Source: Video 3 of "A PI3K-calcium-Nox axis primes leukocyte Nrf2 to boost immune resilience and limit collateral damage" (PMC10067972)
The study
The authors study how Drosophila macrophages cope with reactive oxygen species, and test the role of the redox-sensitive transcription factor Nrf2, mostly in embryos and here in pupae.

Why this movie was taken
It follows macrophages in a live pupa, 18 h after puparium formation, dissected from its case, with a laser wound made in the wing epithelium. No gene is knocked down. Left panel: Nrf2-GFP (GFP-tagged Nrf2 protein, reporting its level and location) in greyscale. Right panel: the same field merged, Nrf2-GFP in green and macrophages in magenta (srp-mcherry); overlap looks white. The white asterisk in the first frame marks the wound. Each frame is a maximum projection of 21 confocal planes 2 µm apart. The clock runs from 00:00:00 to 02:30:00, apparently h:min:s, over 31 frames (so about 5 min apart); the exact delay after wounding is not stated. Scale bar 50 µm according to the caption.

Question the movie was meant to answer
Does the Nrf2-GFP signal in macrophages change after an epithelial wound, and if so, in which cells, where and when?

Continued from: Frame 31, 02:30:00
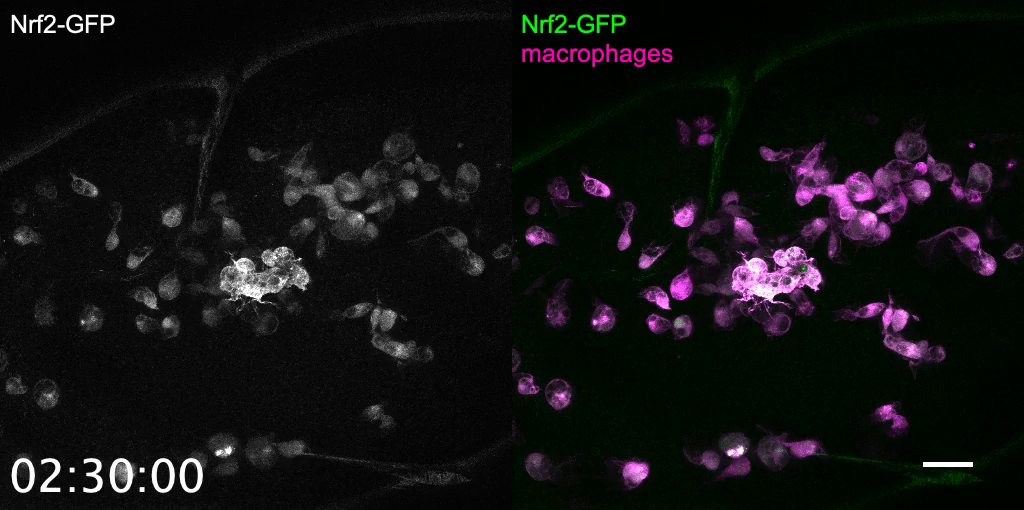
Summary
Macrophages patrol the pupal wing and gather on damaged epithelium, where they probably meet wound-derived hydrogen peroxide and cell debris. In other work, oxidative stress frees Nrf2 from Keap1, so the protein accumulates and switches on protective genes.

Recruitment was already under way at 0 min. By 10 min macrophages had covered the wound, and by 25 min they had formed a compact mass. Nrf2-GFP lagged behind. Over the first 20 min it rose modestly in macrophages across the field, relative to mCherry. From 30 to 35 min it pulled ahead only in the mass, climbing steadily to a peak at 55 to 65 min, with about a quarter of the mass saturated. It then slipped by about a quarter but stayed well above that of other macrophages to 150 min, while the mass spread, withdrew its processes and spread again.

From about 30 min, dark-centred compartments up to 13 µm across appeared in the mass, becoming widespread from about 65 min. They are probably phagosomes or giant vacuoles, although no uptake was resolved. Surrounding macrophages kept moving and regrouping, mostly at moderate Nrf2-GFP. Vacuolated cells away from the wound were bright from the start and followed a separate course.

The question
Partly. Nrf2-GFP rises in the macrophages gathered on the wound, mainly between 25 and 55 min, and remains raised at 150 min. Macrophages elsewhere, even a cell or two away, show no comparable sustained rise (compare 0, 25, 55, 95 and 150 min). Timing and location are therefore clear.

The cause and true size of the rise are not. mCherry also intensifies in the mass, so stacked cells contribute. Comparing cells of equal mCherry leaves no excess at 25 min, about 40% at 55 min and about a third at 150 min, so stacking alone does not explain it. Saturation hides the peak. Epithelial signal falls by more than half, so bleaching could mask small rises elsewhere, including in the epithelium, where an Nrf2 activity reporter spreads from embryonic wounds (PMC6868510). There is no pre-wound or unwounded comparison, and nuclear entry is unresolved.

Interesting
1. Macrophages touching the mass often stay dim. Nrf2 accumulation may need prolonged wound contact or engulfment, beyond mere proximity. Moderate confidence. Test: track single cells with a ratiometric peroxide sensor, and block engulfment (for example, by Draper knockdown) or the wound peroxide source, Duox.

2. The wound mass becomes heavily vacuolated and holds together for two hours. Its cells could hold large phagosomes, swell under stress, or even fuse. In this study's control embryos, macrophages at a wound also pack together and fill with dark compartments that are separate from their marked nuclei, so nuclei are an unlikely explanation. I am confident of the compartments, but not of their contents; fusion is a guess. Test: image single planes with membrane, nuclear and phagosome-acidity markers, label epithelial debris, and use mixed-colour macrophages to detect fusion.

3. GFP-channel signal is not always an Nrf2 response. Vacuolated cells away from the wound carry strong, clumped signal from the start, often with little mCherry, and granules shift within one near the lower vein; they may be loaded with developmental debris. A small mCherry-poor spot stays near the marked wound centre from 65 to 150 min while the mass slides past, so it is probably wound debris. Moderate confidence. Test: image unwounded pupae and siblings lacking Nrf2-GFP, with lysosome and nuclear markers.

